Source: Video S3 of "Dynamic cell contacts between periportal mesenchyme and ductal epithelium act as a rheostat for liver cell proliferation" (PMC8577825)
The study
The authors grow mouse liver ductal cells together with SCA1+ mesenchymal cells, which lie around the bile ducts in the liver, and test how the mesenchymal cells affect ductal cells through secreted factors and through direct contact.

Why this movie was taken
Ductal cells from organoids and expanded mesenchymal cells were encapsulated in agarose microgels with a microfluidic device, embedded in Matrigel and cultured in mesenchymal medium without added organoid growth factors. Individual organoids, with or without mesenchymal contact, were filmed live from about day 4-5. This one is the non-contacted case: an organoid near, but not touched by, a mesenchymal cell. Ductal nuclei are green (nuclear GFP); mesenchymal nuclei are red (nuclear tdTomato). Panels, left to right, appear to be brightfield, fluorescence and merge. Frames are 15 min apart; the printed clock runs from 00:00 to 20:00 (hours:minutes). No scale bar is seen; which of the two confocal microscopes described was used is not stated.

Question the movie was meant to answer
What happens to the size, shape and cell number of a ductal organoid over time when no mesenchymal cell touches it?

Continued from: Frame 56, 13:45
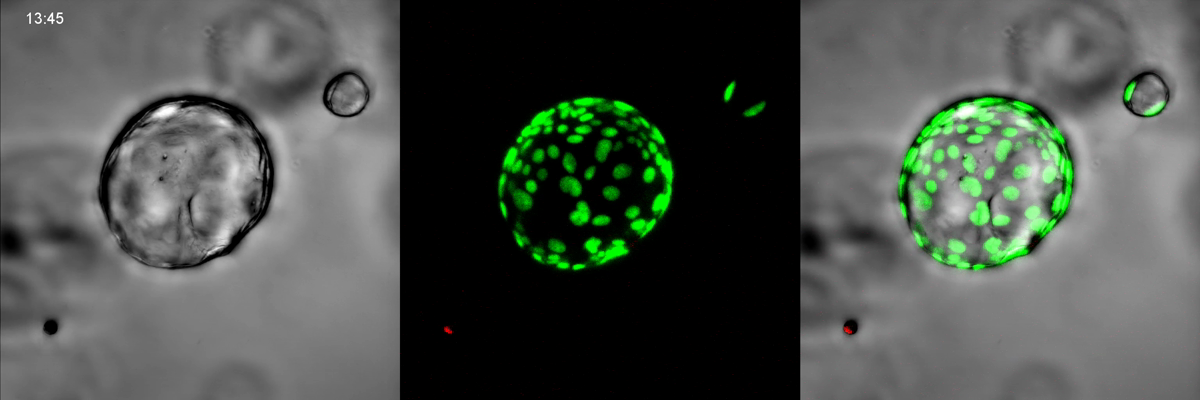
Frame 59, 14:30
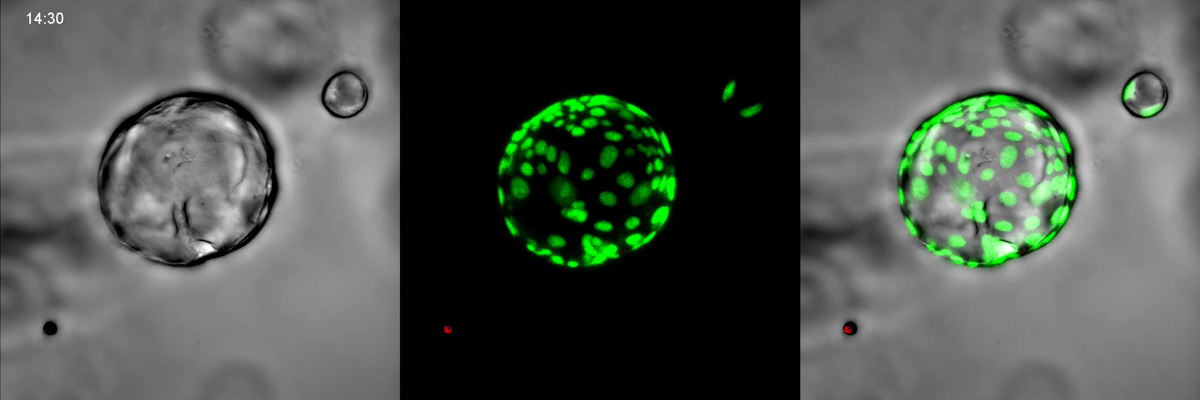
Three ductal cells appear to be in mitosis close together in time, so proliferation continues without mesenchymal touch. The large central nucleus smooths from kidney-shaped to oval by 14:00, then becomes a broad, dim cloud at 14:15 and 14:30, as expected when its envelope breaks down and GFP spreads through the cell. At least this large nucleus was probably replicated and preparing to divide, though that does not rule out polyploidy. On the flank ahead of the fold, another compact nucleus probably becomes an elongated haze at 14:15. Near the top, a nucleus turns hazy at 14:00 and small compact nuclei replace it by 14:30, probably daughters.

The jam does not keep loosening as the 13:45 note suggested: nuclei pack again into a dense wedge, beside a doubled crease and a new refractile spot. Yet the outer flank rounds out and the cyst widens about 2%, so local folding fits better than lumen collapse. Rim nuclei turn roughly 10° the same way. The tdTomato nucleus stays distant.

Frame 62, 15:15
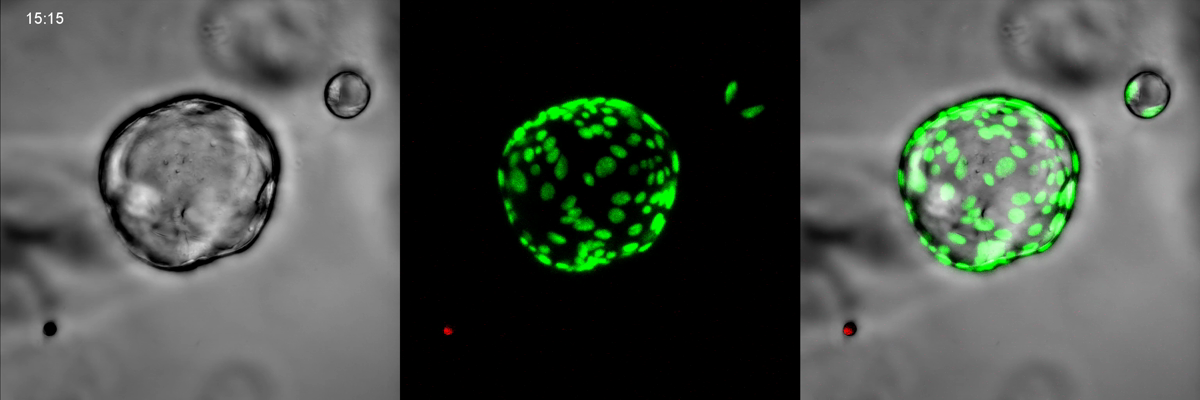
Two ductal cells complete mitosis, firmly adding cells without mesenchymal touch. The central GFP cloud at 14:30 resolves by 14:45 into two faint bodies, which become compact nuclei by 15:00 and separate slightly by 15:15, as expected of daughters re-importing GFP. Each is close to ordinary size, so the large parent nucleus was probably enlarged by DNA replication before division, with less need to invoke polyploidy. On the flank ahead of the fold, the elongated haze is replaced at 14:45 by two small nuclei, probably also daughters.

The wall fold partly relaxes: its doubled crease shortens to a single stub and the refractile spot is gone by 15:00, although nuclei below remain packed. The outer wall meanwhile becomes blunt-cornered, with a small notch on one flank and a flattened side by 15:15. Because the cyst still widens and lengthens about 2%, uneven wall tension fits better than leakage. The sheet turns the same way, no more than about 10°, and the tdTomato nucleus stays distant.

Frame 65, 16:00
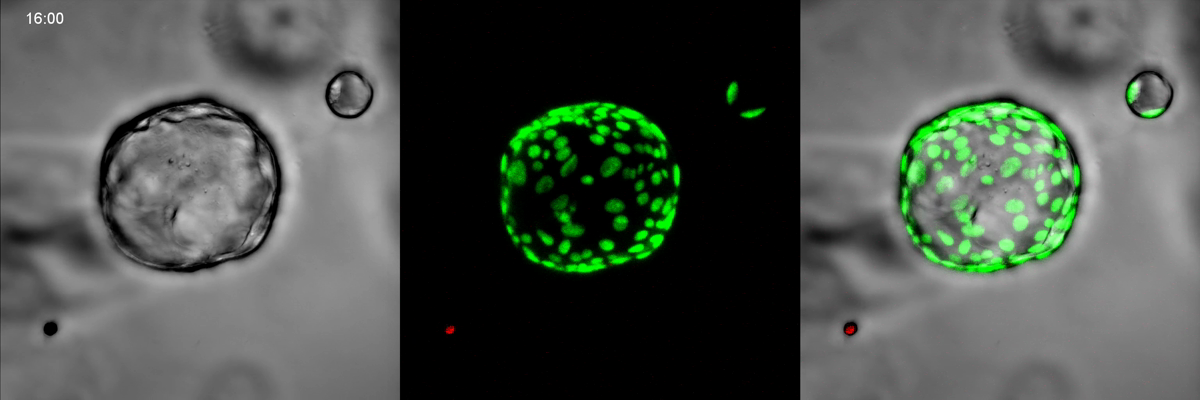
The ductal wall now seems slacker: cyst growth stalls while shallow folds spread along its inner surface. The outline area stays level until 15:45 and then rises only about 1–2% by 16:00, so the previous expansion pauses and begins to resume without clear deflation. The notched flank rounds out by 16:00, but the top flattens and the inner edge becomes scalloped along the top and sides. Cell addition outpacing lumen filling could buckle the sheet; a slight fluid loss or contraction is also possible.

The lower jam, still packed at 15:30, opens by 15:45 into separate nuclei along the flattening wall, so this crowding was reversible. On the adjacent flank, GFP hazes at 15:30 give way to compact nuclei by 16:00, suggesting mitosis, though overlap hides any daughters. An upper-flank nucleus elongates, then becomes a faint pair at 15:45, possibly another division.

Rim nuclei turn roughly 10° the same way, mostly before 15:45, while central nuclei barely move. The tdTomato nucleus stays distant.

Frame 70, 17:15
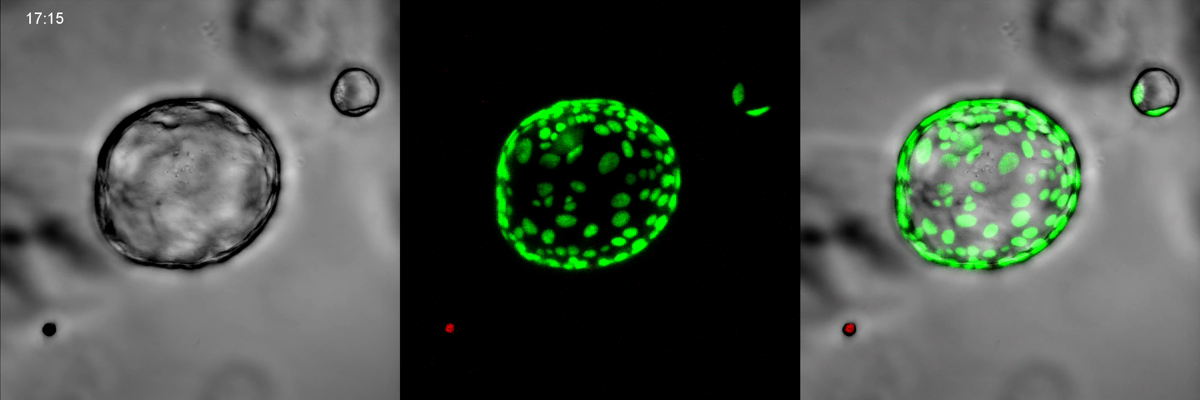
The ductal wall regains tension, so the slackening suggested at 16:00 was largely transient. By 16:30 the stub of the old fold has gone from the near face, and the scalloped inner edge becomes smoother along the sides. The flattened top rounds out, although some creasing remains there. The cyst widens by about 2–3% with little change in length, as expected if the sealed lumen is pressing out a sheet with slightly uneven tension.

Another cell enters mitosis on the upper near face. Its compact nucleus, still visible at 16:30, becomes a large, faint GFP cloud by 16:45, which persists at 17:15 without daughters. The overlapping nuclei near the lower central face separate by 16:30 into two pairs of small, dim bodies. These may be daughters of two divisions, but their small size leaves nuclear fragmentation possible.

Flank nuclei circulate only about 5–10° the same way, clearly slower than in earlier hours, while the large central nucleus barely moves, as expected near a rotation axis that now points roughly toward the viewer. The tdTomato nucleus remains distant.

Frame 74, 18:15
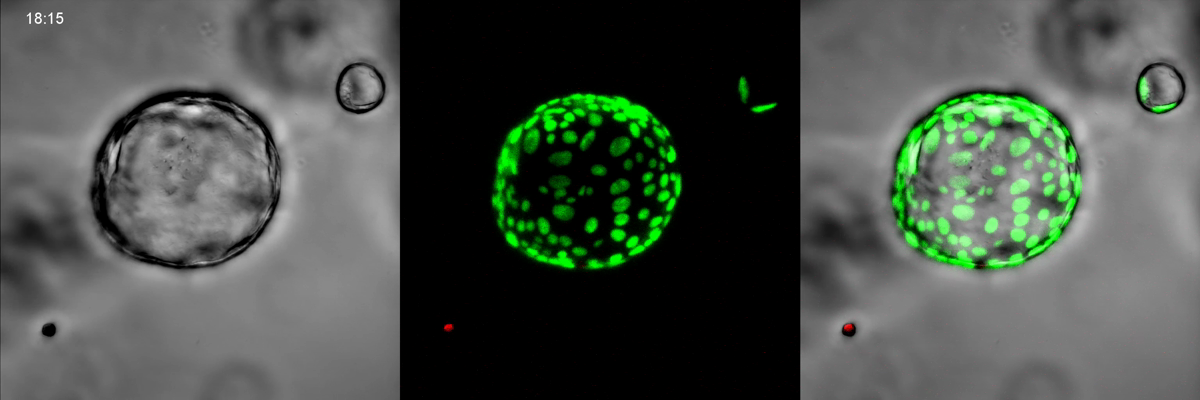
A ductal cell completes mitosis, so the wall is still adding cells without mesenchymal touch. The GFP cloud on the upper near face is nearly gone by 17:30, and compact nuclei, probably including two daughters, stand clear of their neighbours by 17:45. Near the lower central face, one of the small bodies noted at 17:15 becomes a haze at 17:30 and 17:45, then gives way to thin, separating bodies by 18:00, which resembles another division. Yet an hour or so is too soon for a newborn daughter to divide again, so that body was probably an older nucleus that had been overlapped; fragmentation remains possible. A lower-flank nucleus blurs at 17:45 and small nuclei replace it by 18:00, perhaps a third division.

The cyst enlarges about 2–3% in both directions and its top rounds out, fitting continued filling of a sealed lumen. The inner edge of one flank thickens into a new shallow fold, so tension remains uneven. Flank nuclei turn roughly 10° or less the same way, and the tdTomato nucleus stays distant.

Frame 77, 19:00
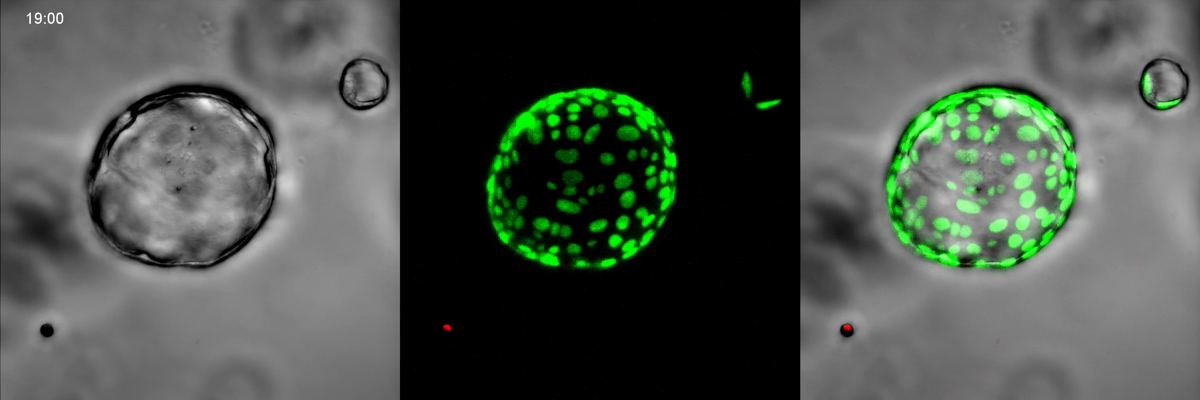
Another ductal cell appears to enter mitosis, while the fold noted at 18:15 moves with the turning sheet. On the lower flank behind the fold, a compact nucleus at 18:30 becomes a faint, cell-sized GFP cloud at 18:45, as expected at envelope breakdown. By 19:00 the haze has narrowed beside neighbouring nuclei, but daughters cannot be identified.

The blurred patch of crowded nuclei on the adjacent flank opens by 18:45. Nuclei then pack higher up, ahead in the direction of rotation, and overlap a large nucleus by 19:00. The inner crease deepens there and the outer wall flattens, so local buckling or contraction is likely. The cyst lengthens about 3% with little widening, which argues against a leak. Flank nuclei turn roughly 5–10°.

The small central bodies stay compact and spread slightly apart without breaking up further. This somewhat favours daughters over progressive fragmentation, although they have not reached ordinary size. The tdTomato nucleus stays distant.

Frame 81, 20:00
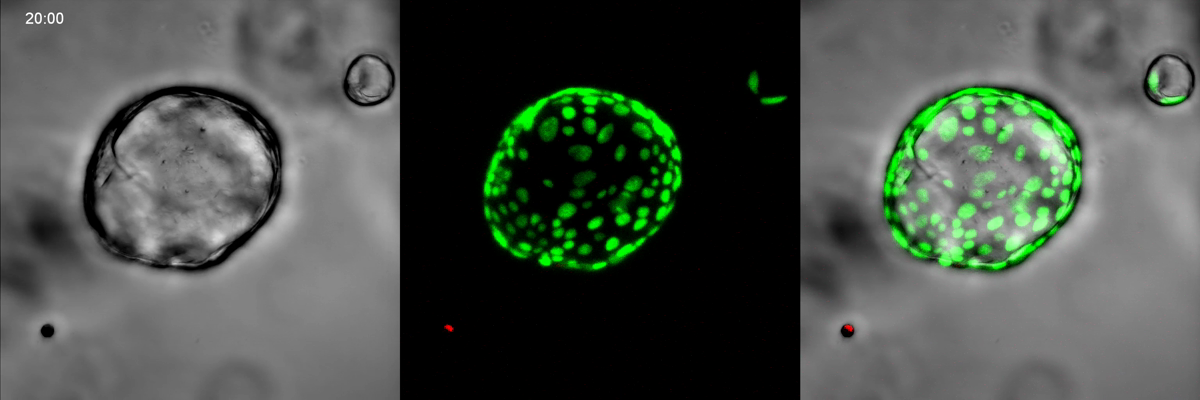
The ductal epithelium ends the movie as a closed, expanding and still dividing cyst, without visible mesenchymal touch. One near-face cell completes a very clear division: its nucleus spreads into a cell-sized GFP cloud at 19:15, the signal concentrates at 19:30, two parallel bars stand apart at 19:45, and two rounded nuclei lie well separated at 20:00. A second cell, on the opposite near face, is intact at 19:30, becomes a broad cloud with a brighter central band at 19:45, and shows two bright bodies parting within the haze at 20:00, as expected of anaphase or telophase. The small central bodies spread apart intact, again favouring daughters over fragmentation.

Over this hour the cyst widens about 3–4% with little change in length, so the lumen is still retaining fluid. The scalloped inner edge smooths along the top by 19:30, and a rounded infolding or pocket that appears at the opposite flank at 19:15 shrinks and is gone by 19:45. The older fold instead deepens, its inner surface pulling away from the outer margin, so pressure flattens some buckles while local contraction or crowding probably sustains this one.

Flank nuclei still turn slowly, roughly 5–10°. The tdTomato nucleus stays distant, so touch by that cell was not needed for growth, but the movie cannot show whether secreted factors drove it. A very faint tdTomato-channel spot at the wall's outer edge is more likely debris than a nucleus, though a dim mesenchymal fragment cannot be excluded.

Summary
Ductal cells form a sealed, single-layered cyst. Probably, ion secretion draws water into the lumen and stretches the wall while division adds cells. From 00:00 to 20:00 the cyst widens about 63% and lengthens about 45%, giving roughly 2.3 times the outline area. The area grows about 6% per hour over the first six hours and about 3–4% per hour afterwards, with near-level stretches around 07:00–08:00, 10:00–11:00 and 15:00–15:45, when the wall is dented or folded or has just been so.

Nuclear GFP repeatedly disperses into cell-sized clouds and returns as compact nuclei, as expected when nuclear envelopes break down and re-form. The clearest divisions in the cyst finish around 06:00, 09:45, 12:00, 15:00 and 20:00. The epithelium rotates as a sheet, about 18° per hour at first, nearly 30° around 03:15–04:15, mostly 15–20° until mid-movie and about 8–10° at the end, while the axis swings toward the viewer by about 14:00.

The wall dents at 06:15 and recovers by 07:30. Later folds and crowded patches come and go, notably at 10:15–16:00 and 18:15–20:00. Because the cyst keeps expanding, these fit local buckling or contraction better than collapse. The tdTomato nucleus stays distant throughout. Its signal fades until about 03:30, then returns and about doubles its starting level by 16:00, so the fading was not lasting bleaching or loss, although the rounded cell's health remains unknown.

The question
Without visible mesenchymal touch, this organoid grows, stays closed and roughly round, and adds cells. Frames 00:00, 06:15, 11:30, 15:15 and 20:00 show the expansion clearly, including a shift from slightly long to slightly wide. Division is best supported at 05:15–06:15, 09:00–09:45, 11:30–12:15, 14:15–15:15 and 19:15–20:00. Resolvable nuclei rise about 1.8-fold, less than the area, which hints that the wall also stretches. Overlap, crowding and limited depth still prevent a reliable total or doubling time.

The answer is clear for size and shape, and partial for cell number. It covers one organoid. A very faint tdTomato-channel spot rides on the wall's outer edge after about 13:00; it does not look like a nucleus, but it keeps absence of all contact from being absolute. In the study's companion movies, two cysts carrying tdTomato nuclei collapse within hours while an uncontacted cyst beside one of them enlarges, and a later protocol states that mesenchyme inhibits ductal growth through direct contact (PMC10251150). This movie alone has no contacted organoid and none grown without mesenchymal cells, so it cannot show what contact changes or whether secreted factors drive growth.

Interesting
1. The sheet rotates persistently and slows as the cyst enlarges. The slowing exceeds what the larger radius alone would give at constant crawling speed, so crowding or weaker traction may contribute. Confidence is high for the turning, low for the cause. Track nuclei in 3D beside matrix beads, and inhibit Rac or integrins.

2. Folds form while the cyst is expanding overall, some during growth pauses, and some travel with the sheet. Cell crowding or local actomyosin contraction could outpace stretching. In pancreatic organoids, low lumen pressure with fast proliferation gives complex rather than spherical lumens (PMC12807866). Confidence is high that folds recur, low on mechanism. Image membranes, myosin and lumen volume, then inhibit myosin or alter fluid secretion.

3. The small neighbour goes through mitosis at 01:45–02:30 and then keeps two nuclei to 20:00. It enlarges, and its nuclear pair turns about 120° in the same sense as the cyst, mostly at 08:00–10:45, but no further division is seen while the large cyst divides repeatedly. The different timing of the turning argues against the whole gel rolling. Proliferation may depend on cyst size, wall stretch or cell state. Confidence is moderate for the difference, low for the cause. Follow many small and large cysts with a cell-cycle reporter, and alter lumen pressure.

